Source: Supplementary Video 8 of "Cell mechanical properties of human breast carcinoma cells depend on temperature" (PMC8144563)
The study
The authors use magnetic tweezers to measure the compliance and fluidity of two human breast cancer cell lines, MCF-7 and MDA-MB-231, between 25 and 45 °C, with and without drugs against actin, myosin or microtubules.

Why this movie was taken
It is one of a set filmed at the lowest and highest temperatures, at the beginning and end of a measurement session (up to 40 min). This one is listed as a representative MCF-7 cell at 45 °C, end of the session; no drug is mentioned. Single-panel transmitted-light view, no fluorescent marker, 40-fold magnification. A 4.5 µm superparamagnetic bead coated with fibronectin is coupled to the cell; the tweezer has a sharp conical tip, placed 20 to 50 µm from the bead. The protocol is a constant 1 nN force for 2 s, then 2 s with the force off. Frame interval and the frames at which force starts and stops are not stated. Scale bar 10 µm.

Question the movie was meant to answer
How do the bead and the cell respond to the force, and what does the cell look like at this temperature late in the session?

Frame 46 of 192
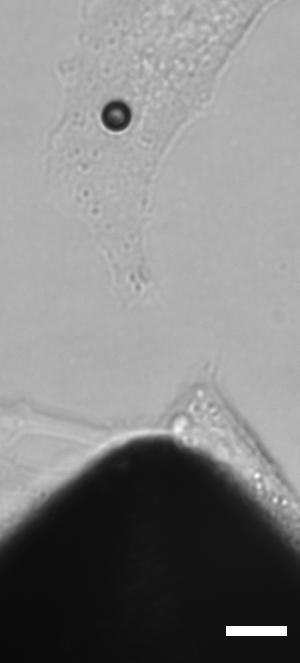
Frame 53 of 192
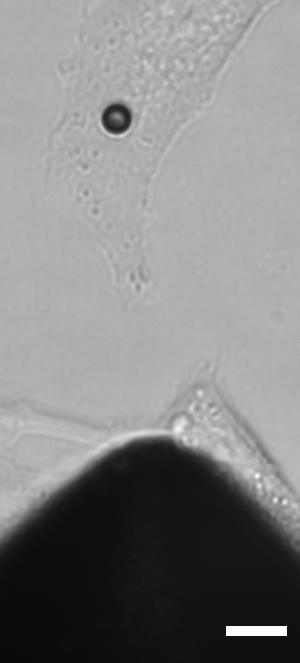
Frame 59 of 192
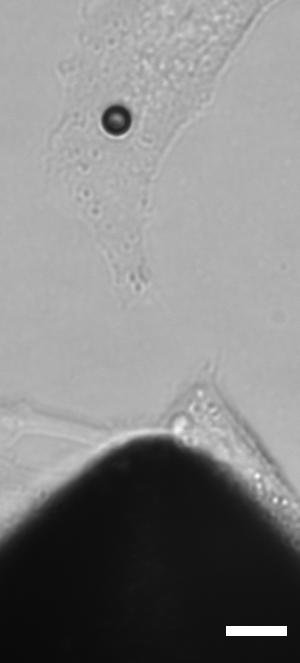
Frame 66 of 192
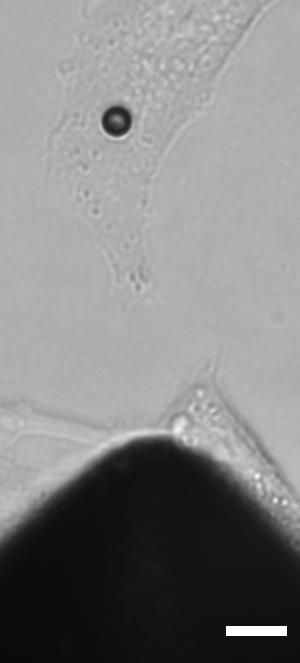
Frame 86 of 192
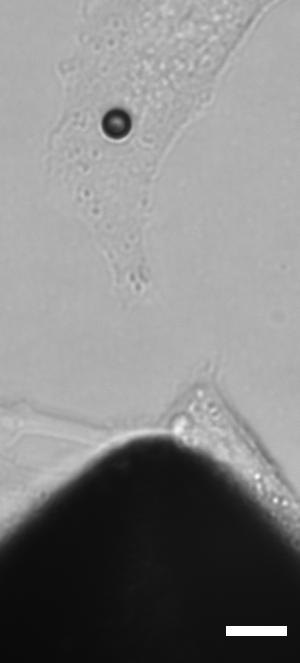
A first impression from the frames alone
The cell lets the bead move nearly 2 µm while cytoplasm a few micrometres away hardly follows. Seen: bead displacement peaks near 1.95 µm, while structures 5 to 7 µm away shift typically about 0.05 µm, or 2 to 3 percent. Established: on a thick elastic medium, surface displacement falls roughly as bead radius over distance, so tens of percent would be expected there. Inference: the cortex is screened by a thin layer gripped by the substrate, the cortex shears over an uncoupled deeper cytoplasm, or the bead rolls or slides. Pure rolling without slip would need about 50 degrees of rotation for this travel (1.95 µm over a 2.25 µm radius), and the plain bead would hide it. A very thin cell region here would require shear strain near or above one, which makes rolling or cortical sliding more plausible. This decides whether the bead reports cytoskeletal compliance at all in this cell.

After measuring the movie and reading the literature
Pulled bead moves far, nearby cell barely follows
In one heated breast cancer cell a pulled magnetic bead moved 2 µm while cell contents 4.5–6 µm away followed by only about 3–4% of that, against 6–20% in three other MCF-7 cells whose beads moved four to five times less; why is untested.

What cannot be tested comes first: the bead carries no orientation mark, the cortex is unlabelled, and cell thickness, granule depth and actual force are unknown. No cause can be proved from this movie.

A fibronectin bead pulls on the cortex through integrins. In Video 8 it creeps 2.02 µm and recoils 67%. With the bead's sweep masked and its halo bias subtracted, the cell 4.5–6 µm away moves 44 nm at onset, 75 nm over the whole pull and 18 nm back at release, 3–4% of the bead's step. The release value is close to the noise. Injected 1/r motion was recovered, so tens of percent would have been seen, and far structures stay put. The first reader's number is right near the bead. Beyond 6 µm nothing returns at release, and granule drift ahead of the bead over the long gap is as large as the signal. A front/back difference appeared in one method and not the other, so I drop it.

Three other MCF-7 movies give context. Their surroundings at 4.5–6 µm follow by 9–13% at onset and 14–20% at release (6–20% over the whole pull), so Video 8 is the lowest of 4. In nanometres the four are alike there: 22–35 nm at onset in the others, 44 nm in Video 8, although its bead steps about five times farther. The extra travel is therefore spent mostly close to the bead. I infer a soft attachment or soft cortex patch, on a spread cell where the glass confines deformation; about even odds. Less motion than the thick-medium 1/r expectation is found in 4 of 4 MCF-7 cells, so that expectation is the wrong baseline here.

Against this reading: at 6–11 µm Video 8 moves more than the others at onset and fails to return at release, so the likeness does not extend outward. There is one far-moving bead, and only one other MCF-7 movie opened is at 45 °C. A locally thinner cell, pivoting, or cortex sliding over deeper cytoplasm remain possible. Rolling is neither shown nor excluded; recoil and power-law creep argue against plain slip.

The paper analyses only bead travel. All five figures and Fig. S1 were viewed; none shows the surroundings. By my conversion the bead is high but inside the plotted single-cell spread. That bead response depends on embedding and underlying thickness is published (PMC4917937), as is rapid decay of local deformation (PMC7524734). Bausch 1998 is recalled, not opened. What is left is a modest caution about reading one bead as cell compliance.

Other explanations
1. Thin-layer screening by the substrate alone, with a thinner or softer cell region under this bead (25%): fits less-than-1/r motion in 4 of 4 MCF-7 cells; needs a special place to explain a 4–5-fold larger bead travel. Thickness was not measured. 2. Rolling or pivoting (10%): 2.0/2.25 rad is about 50°. The highlight inside the bead shifts only 0.4 px and returns, but may be a lens effect, so this does not exclude rolling; bead-frame change (rms 4.06) exceeds noise (0.77) and is the largest of the movies, which cannot be interpreted. No rotation test can be run on an unmarked bead. 3. Cortex sliding over uncoupled cytoplasm, granules too deep (15%, overlaps): one plane, no label, cannot be tested; the bead-like surface itself is not seen. 4. Plain slip or detachment: unlikely, 67% recoil. 5. Larger actual force on this bead: not checked; 1 nN is nominal, and more force should also move the 4.5–6 µm ring more, which is not seen clearly. 6. Tracking artefact: rejected for tens of percent, not for differences of a few percent.

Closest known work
Nearest opened: PMC4917937 (passages): with optical tweezers, bead response depends on immersion angle and on cell thickness under the bead because of the nearby rigid substrate. Same: a bead does not report modulus alone. Differs: no motion of surroundings shown in the passages read. PMC7524734 (passages): twisted RGD beads, rolling as a defined mode, embedding measured, and rapid decay of deformation in a uniform elastic body. Same: local deformation. Differs: torque, nuclear readout. PMC7417586 (passages): same setup; passages found hold no displacement field. Left as new: only the comparison of surrounding motion in these 4 MCF-7 movies. Bausch et al. 1998 (Biophys J), recalled as mapping a bead's displacement field on adherent fibroblasts, was not found in searches and not opened; a lead that probably removes novelty of the decay itself.

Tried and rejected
My earlier draft said distant motion in µm is similar in all four MCF-7 cells out to 8 µm and that decay is steeper than 1/r in all four; a check does not support this beyond 6 µm, and in Video 8 the whole-pull signal ahead and behind is flat from 4.5 to 8 µm, so both were narrowed. Front/back asymmetry dropped because methods disagree. Unmasked tracker gave false motion near the bead. First synthetic control failed, repeated in a check. First MDA bead tracks were too small, redone (0.99, 0.82 µm; Video 5 power-law fit unusable). Decoys: none for Videos 5 and 7, none over the long gap for Video 6, one for Video 2. Cell-line comparison dropped. Rotation from bead texture: no claim.

